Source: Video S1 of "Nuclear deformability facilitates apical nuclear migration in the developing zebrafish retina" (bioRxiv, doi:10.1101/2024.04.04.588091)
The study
The authors ask whether the mechanical properties of nuclei, altered by overexpressing the nuclear envelope protein Lamin A, affect nuclear behaviour in the retinal neuroepithelium of living zebrafish embryos. This tissue is a pseudostratified layer of elongated cells attached at both their apical and basal ends.

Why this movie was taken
It introduces the normal tissue, without Lamin A overexpression. Single panel. The embryo is from the Tg(hsp70:H2B-RFP) line, in which a heat-shock promoter drives a red histone tag that labels nuclei (shown in grey). Cell membranes and cell cycle phase are not labelled. Live imaging in this study was by light sheet microscopy at about 26-36 hours after fertilization, in anaesthetised embryos. One image per minute; the printed clock runs from 0 to 120 min. Some frames in the file are repeats. The caption gives the scale bar as 10 µm, but it looks too long for that relative to the nuclei, so the scale is uncertain.

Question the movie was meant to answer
What do nuclei in this tissue do over two hours, in position, shape and appearance?

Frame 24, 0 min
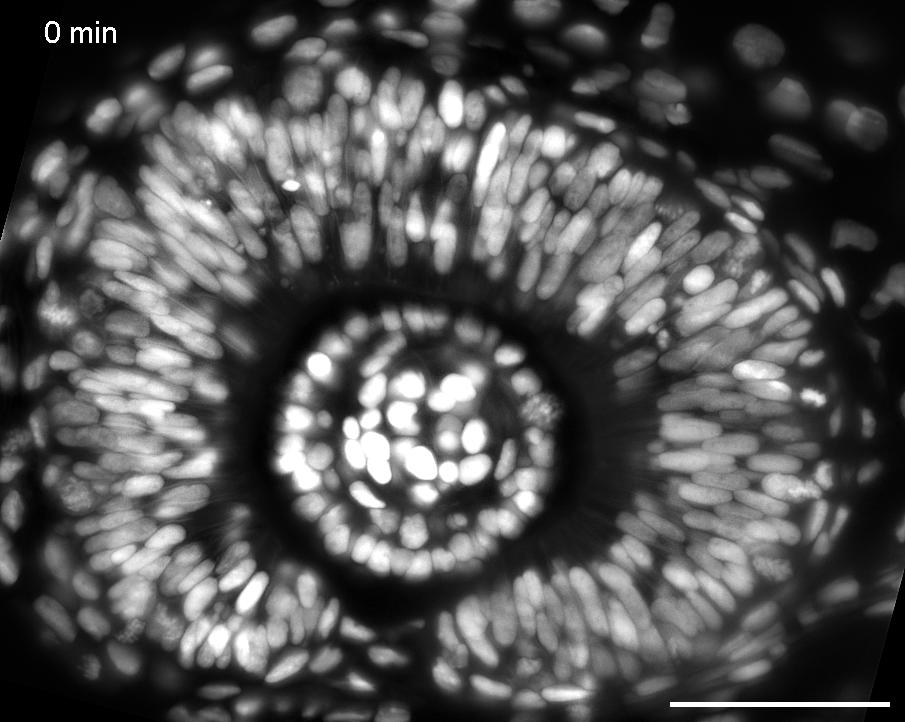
This is a section through the optic cup, at 28-32 hours by the movie's title card, which also gives the bar as 50 µm; the lens is then about 65 µm across. The retinal neuroepithelium curves around the lens, its apical surface facing outward and its basal surface facing the lens. Each progenitor spans the full thickness, but H2B-RFP shows only its chromatin, so the cell bodies must be inferred. The nuclei are packed at staggered depths and elongated along the apicobasal axis, as expected where slender cells crowd together. Basally they leave a zone almost free of nuclei, probably filled by thin basal processes. The break in the retina below the lens, with a few nuclei inside it, is probably the choroid fissure with periocular cells. Flattened nuclei outside the retina probably belong to pigment epithelium and surrounding tissue.

In earlier work on this retina, nuclear movement is stochastic for most of the cell cycle, with brief actomyosin-driven apical runs in G2 before division at the apical surface (PMC2791877). The movie gives the baseline for altering nuclear stiffness with Lamin A.

The tissue is already proliferating. One progenitor holds its chromosomes in a compact bar at the apical edge, probably a metaphase plate; its side is called the first flank here, since nasal and temporal cannot be told apart. Coarsely textured nuclei elsewhere along that edge and in the lens epithelium fit mitotic entry, while most deeper nuclei are smooth and interphase-like. A small, intense body deeper in the epithelium may be a dying cell's condensed chromatin. Movement cannot be judged from one frame.

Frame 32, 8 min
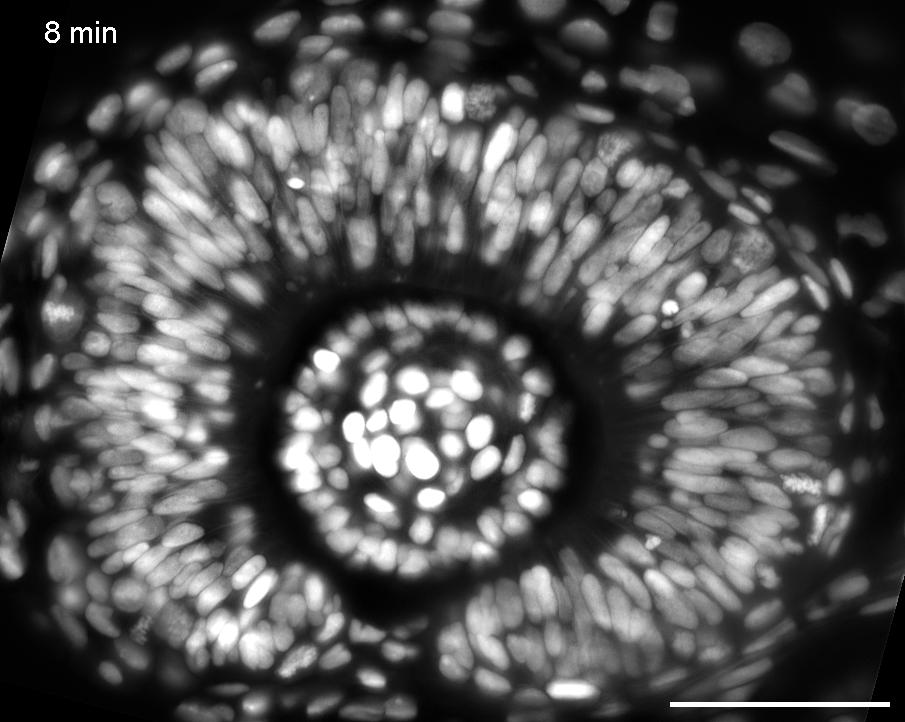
A retinal progenitor divides during these minutes. At the apical edge of the first flank, toward the fissure, clumped chromatin is one mass at 3 min and two parallel sets by 4-5 min, about 9 µm apart at 6 min. That fits anaphase, with spindle microtubules presumably pulling the sisters apart. The sets lie roughly side by side along the apical surface, so both daughters begin there.

Other cells are at neighbouring steps. A little further along that edge, chromosomes form a clumped ring until 7 min and a narrow plate at 8 min. Higher on the same flank, another clump tightens into a plate by 4-5 min and is broadening again by 8 min. In the lens epithelium, a nucleus coarsely textured until 5 min becomes two pieces at 6 min, one bright and one dim; the bar left at 7-8 min is therefore probably one sister set rather than a metaphase plate. Just outside the second flank, probably in the pigment epithelium, a chromosome bar persists inside a dim, rounded cell body, probably H2B-RFP released into the cytoplasm.

Most interphase nuclei below keep their elongated shapes and depths. The intense body noted earlier has barely changed, which favours dying chromatin over mitosis, and a second became conspicuous deep in the epithelium from about 4 min. The lens and retina shifted together slightly, so small displacements are not yet nuclear migration.

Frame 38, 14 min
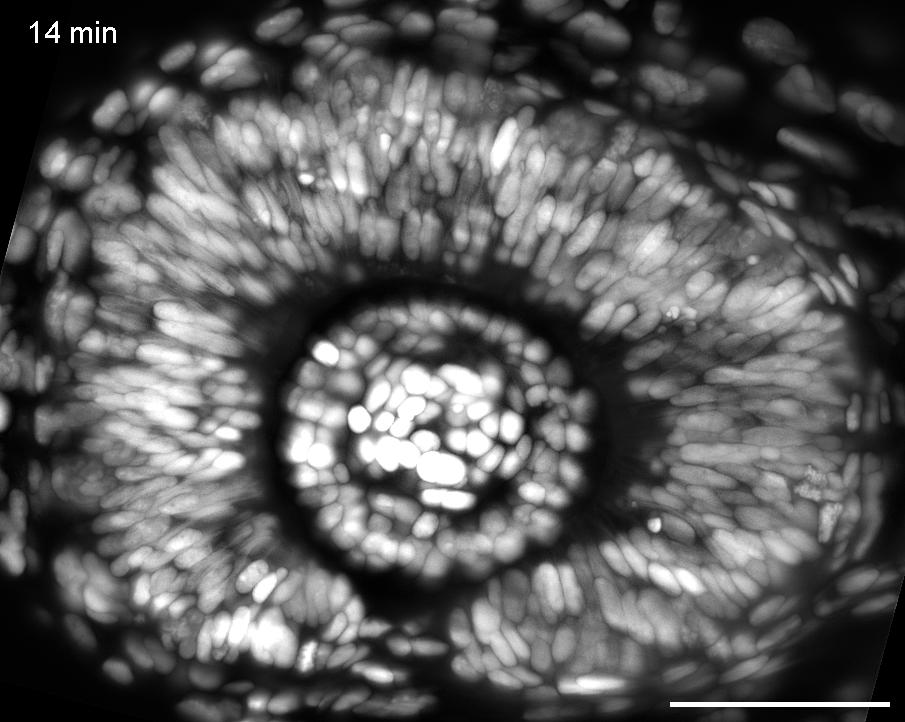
A second progenitor on the first flank reaches anaphase. Its chromosomes hold a narrow plate at the apical edge from 8 to 13 min, then lie in two parallel rows at 14 min. At least five minutes of alignment precede a separation that fits within one minute, as expected when sister cohesion is released only once the chromosomes are attached.

Neighbouring cells are leaving or entering mitosis. The lens bar rounds into a smooth oval by about 11 min, which fits a daughter decondensing. Higher on the first flank, the former plate becomes a smooth oval by 10-12 min; only one daughter is seen, so its sister probably lies at another depth. The first division's daughters also lose their sharp outlines. At the outer edge of the fissure lip, an elongated nucleus turns coarse at 9 min and compact by 13-14 min, consistent with mitotic entry. The bar outside the second flank holds its position to 12 min and broadens at 13 min.

Most interphase nuclei stay recognisable beside the same neighbours, with no clear apical run. The sudden crowding at 14 min is not growth: it appears across the whole eye in one minute, so the displayed depth or slice thickness changed. The intense deep body also appears as several pieces then, which fits apoptotic chromatin but may reflect the same change.

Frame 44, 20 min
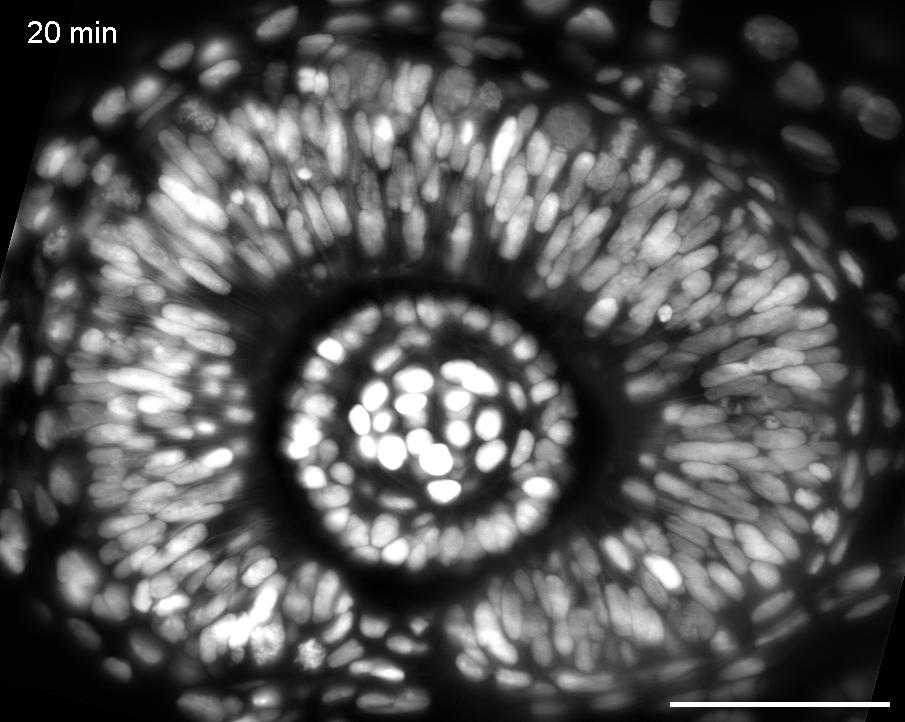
The first-flank division is completed. Its sister sets are about 7 µm apart along the apical surface at 15 min and round into small compact nuclei by 20 min, so decondensation begins within about five minutes of anaphase. Outside the second flank, the chromosome bar inside the rounded cell, already broadening at 13 min, is replaced by two bright pieces by 15-16 min, strung out along the outer layer. That fits a probable pigment epithelial cell dividing within its sheet.

Two separate mitotic cells lie beside the fissure. The cell at the outer edge of the lip keeps compact, clumped chromatin, while a larger nucleus just inside it, in the retina, becomes speckled from about 17 min, consistent with prophase. Opposite the fissure, two bright compact pieces sit side by side apically from 17 min and may be recent daughters. Large, dim, rounded apical nuclei nearby probably belong to late G2 or early mitotic cells, although no cell cycle marker confirms this.

Back in a thin section from 15 min, slender basal nuclei hardly change depth, a clean sign that interphase nuclei drift slowly in this crowded tissue. The return to a single ring of lens epithelial nuclei confirms that the crowding was optical. The deep body is a single bright spot again, so apoptosis remains likely but progressive fragmentation is not shown.

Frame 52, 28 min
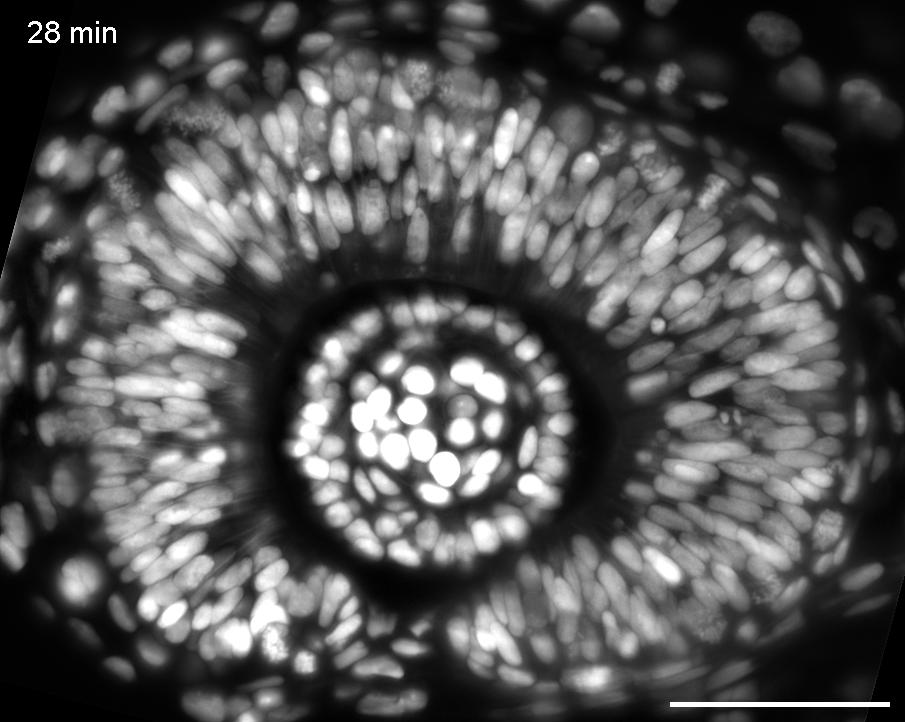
Several cells gather their chromosomes into plates within a few minutes of each other. Beside the fissure, the retinal nucleus speckled at 20 min is clumped at 24 min and an oblique bar from 25-26 min. On the first flank, away from the fissure, a nucleus clumped at 21 min is a narrow plate at the apical edge by 27-28 min. On the second flank, opposite the fissure, a rosette at 21-26 min is seen as a plate from 27 min. Each fits prometaphase followed by metaphase, with spindle microtubules probably doing the gathering.

A different cell at the outer edge of the fissure lip, clumped since 9 min, splits into two pieces at 25 min; one stays compact at 26-28 min while the other fades. That fits anaphase with one sister leaving the plane. Other apical nuclei are coarse, so entry is asynchronous.

One large, dim, smooth apical nucleus persists for the full eight minutes without visible chromosomes, favouring an intact nucleus, perhaps in late G2.

Bright interphase nuclei below remain elongated and make no obvious apical run. Paired small bright pieces in a dark gap midway through the epithelium are probably apoptotic debris. The changing pattern of lens fibre nuclei more likely reflects a drifting plane than rearrangement.

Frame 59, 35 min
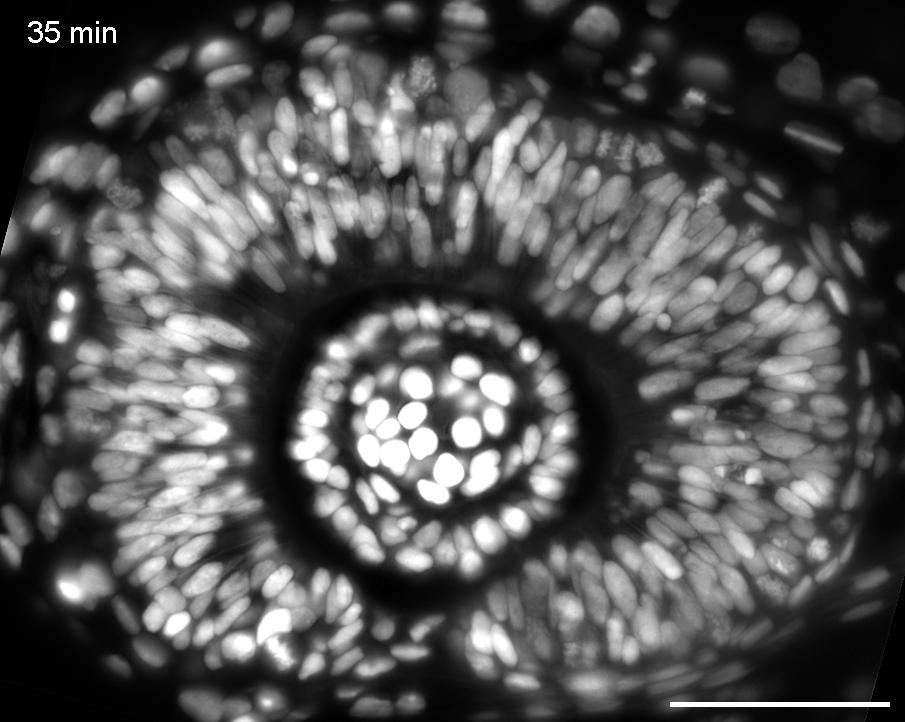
Three apical progenitors wait at metaphase. Beside the fissure, the oblique bar present since 25-26 min stays aligned through 35 min without separating. The first-flank plate also persists for the whole interval, and the second-flank plate is sharp until about 32 min, then blurs. Such waits fit chromosomes held by the spindle until all are attached. On the first-flank lip of the fissure, by contrast, clumped chromatin at 34 min lies in two short columns at 35 min, probably early anaphase.

The very bright interphase nucleus just above the fissure-side mitotic cell has become a crescent that cups it. Probably the neighbour's mitotic rounding presses on it, showing that a normal nucleus can bend without visibly breaking, though plane drift may exaggerate the curve. In other cells, low Lamin A goes with softer nuclei.

At the outer edge of the fissure lip, the compact chromatin left after the split at 25 min becomes a smooth nucleus by 31 min, consistent with a daughter decondensing. Outside the second flank, the two pieces present since 15-16 min sharpen and brighten by 30-33 min. They are probably the daughters of that earlier division rather than a new anaphase.

Interphase nuclei show no clear apical run. Bright fragments midway through the epithelium look more conspicuous by 35 min, again probably apoptotic debris, partly brought into view by drift.

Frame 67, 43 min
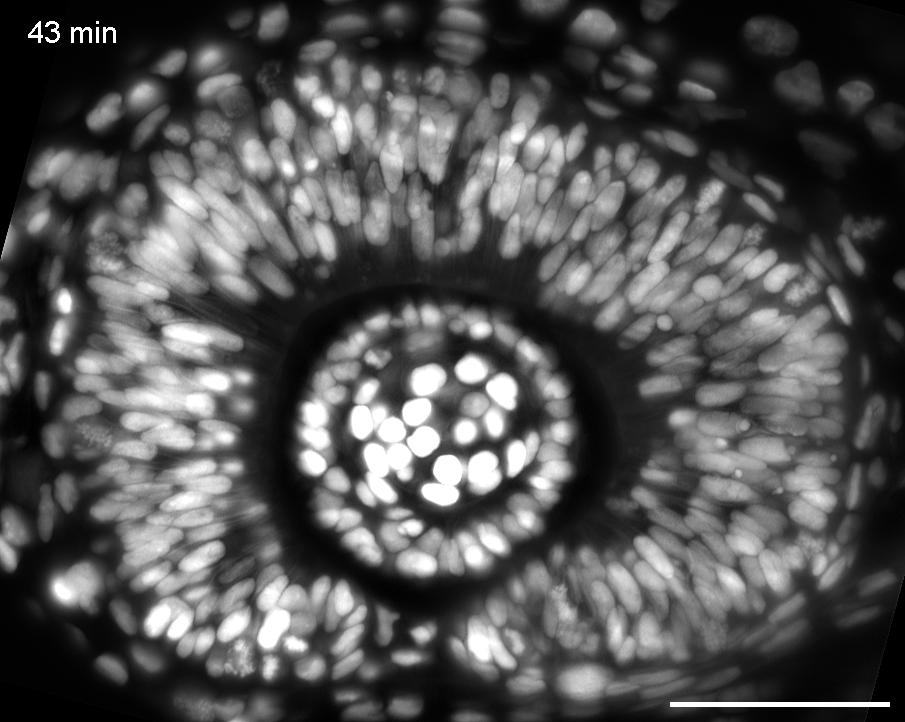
The mitotic cell beside the choroid fissure goes through anaphase. Its chromosomes are a bar to 37 min, a broader mass at 38-39 min and two sets at 40 min, about 9 µm apart at 42 min. A wait of some 12 minutes at the plate thus ends in separation within about two minutes, which fits a checkpoint-held metaphase followed by rapid pulling by the spindle. Across the fissure, the two columns of 35 min are clearly apart by 36 min, another division, and become small dim nuclei afterwards.

On the second flank, the blurred plate gives way to one compact set at 37-39 min that is a smooth nucleus by 43 min. This fits anaphase with only one sister in the section.

Mitotic entry continues. Beside the dividing fissure cell, a round nucleus is speckled at 37 min and loosely clumped by 43 min, consistent with envelope breakdown. A first-flank apical nucleus condenses from 39 min, while the older plate on that flank is still waiting.

The bright neighbour of the fissure cell loses its crescent shape by 38 min, before separation, and is plump by 43 min. It may have sprung back elastically, but a slight plane shift means release of pressure is not shown. Most interphase nuclei stay elongated without a clear apical run.

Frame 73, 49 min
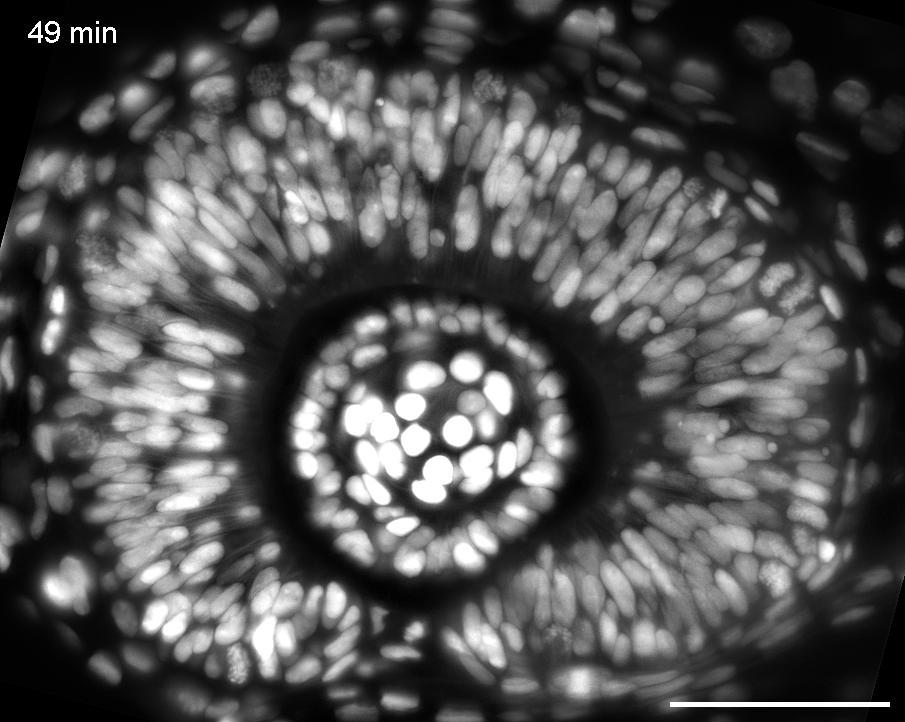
A nucleus beside the fissure, on the first-flank lip, probably makes an apical run as it condenses. Still well below the surface at 41 min, it becomes ragged and stretched along the apicobasal axis at 43-44 min, and by 45-47 min a clumped ring of chromosomes lies about 9 µm closer to the apical edge. That would fit the actomyosin-driven move known from G2, finishing in early mitosis. No step change in focus occurs then, but another nucleus lies close by, so identity is probable rather than certain.

On the other fissure lip, the speckled nucleus narrows because its chromosomes align: it is a plate from 44-45 min through 49 min. The sisters of the earlier division beside it smooth into ovals by 46-48 min.

Further along the first flank, the long-waiting plate begins to separate at 48-49 min, after about 20 minutes of alignment, giving one bright and one dim set. Near it, two clumped masses at 49 min are neighbouring cells: one has been clumped since 42 min, and the other was a smooth, bright nucleus, bent around it, until 48 min.

Most interphase nuclei keep their depth. The clumped lens nucleus of 42 min gives way to a smooth oval by 46 min, so mitosis there is doubtful.

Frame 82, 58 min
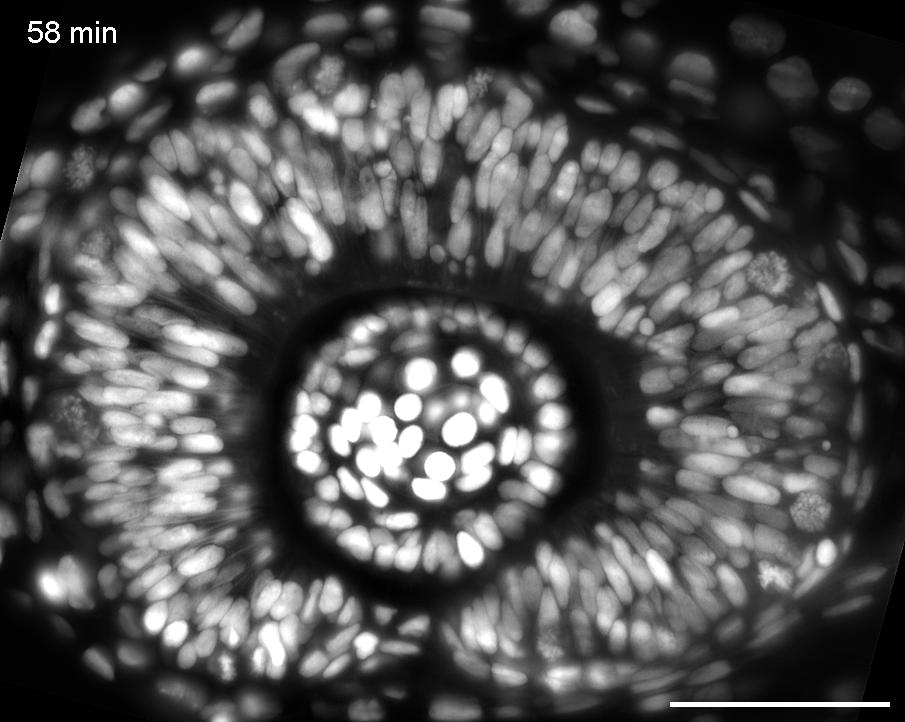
Two more retinal divisions finish. On the first flank, the sister sets that began parting at 48-49 min are about 8 µm apart by 51 min and round into small smooth nuclei by 54-57 min. Beside the fissure, the second progenitor holds its plate until 55 min, broadens at 56 min and is two sets at 57 min, about 7 µm apart at 58 min. It aligned for roughly 11 minutes, so progenitors in the same retina wait for quite different times before an equally quick separation.

Far from the fissure on the lower first flank, an apical progenitor keeps coarse chromatin until about 55 min, then packs it into a compact, irregular mass by 58 min, probably as the spindle gathers its chromosomes. Its neighbour becomes a large, round rosette.

Higher on that flank, the two clumped neighbours of 49 min remain separately textured until 56-57 min; by 58 min only one large rosette is clear, and the other has probably left the plane. On the second flank, speckled apical nuclei persist for all nine minutes.

Interphase nuclei below stay elongated and near their former depths. Changes among lens fibre nuclei are probably plane drift.

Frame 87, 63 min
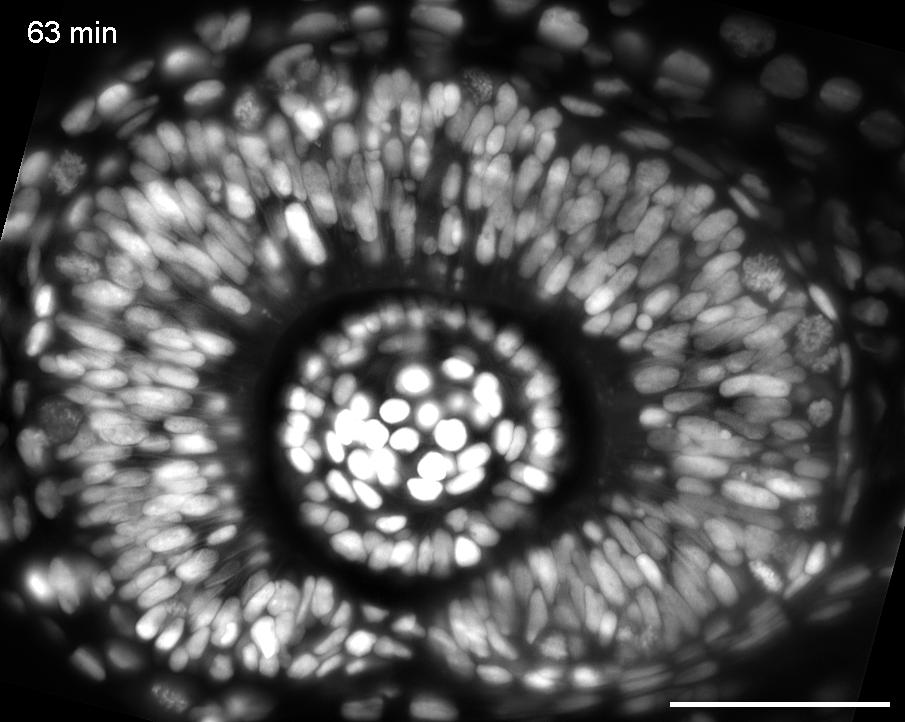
The apical progenitor on the lower first flank, far from the fissure, aligns its chromosomes. The irregular clump seen at 58 min narrows to a short bar by about 60-61 min and remains one at 63 min. This fits prometaphase to metaphase within a few minutes, with spindle microtubules probably doing the gathering. The bar lies roughly perpendicular to the apical surface, so the unlabelled spindle probably lies parallel to it, which would place both daughters apically. No separation is visible yet.

Beside the fissure, the sister sets that parted at 57-58 min lose their sharp outlines and are smoother nuclei by 62-63 min, consistent with decondensation.

Higher on the first flank, the rosette stays clumped, and from about 60 min a second coarsely speckled nucleus is clear nearby, another cell in early mitosis. The large rosette next to the metaphase cell becomes smaller and dimmer from 61 min; it may be leaving the plane, or dividing along the line of sight.

Interphase progenitors below keep their elongated nuclei and approximate depths. The whole eye shifts together slightly, so that common motion is not nuclear migration.

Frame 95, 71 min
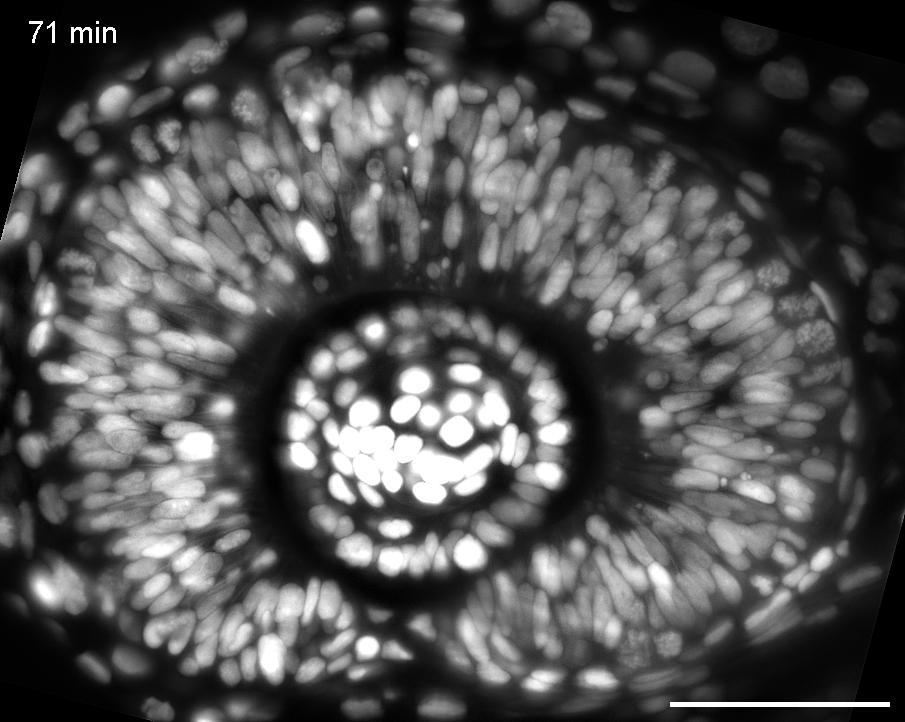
The metaphase cell on the lower first flank divides. Its bar persists to 65 min, broadens at 66 min and is two compact sets at 67 min, about 8 µm apart at 68 min. The sets lie side by side along the apical surface, supporting the inference that the spindle ran parallel to it. The shrinking rosette beside it is joined by a second small cluster at 65-66 min, and both are smooth by 69-70 min; it probably also divided, seen nearly end-on.

In the tissue outside the second flank, a clumped cell gives two clear sets at 64 min, so periocular cells are dividing too. Higher on the first flank, a newly condensed apical nucleus draws its chromosomes toward a plate by 71 min.

On the second flank, opposite the fissure, two neighbouring nuclei are both smooth until about 67-68 min, then condense side by side. The two clumped masses at 71 min are therefore separate cells entering mitosis, not an anaphase, and the gradual change argues against a sudden plane shift.

A small, intense body appears midway through the retina at about 68 min and persists, probably apoptotic chromatin. The bright basal landmark nucleus stays basal, and interphase nuclei show no clear apical run.

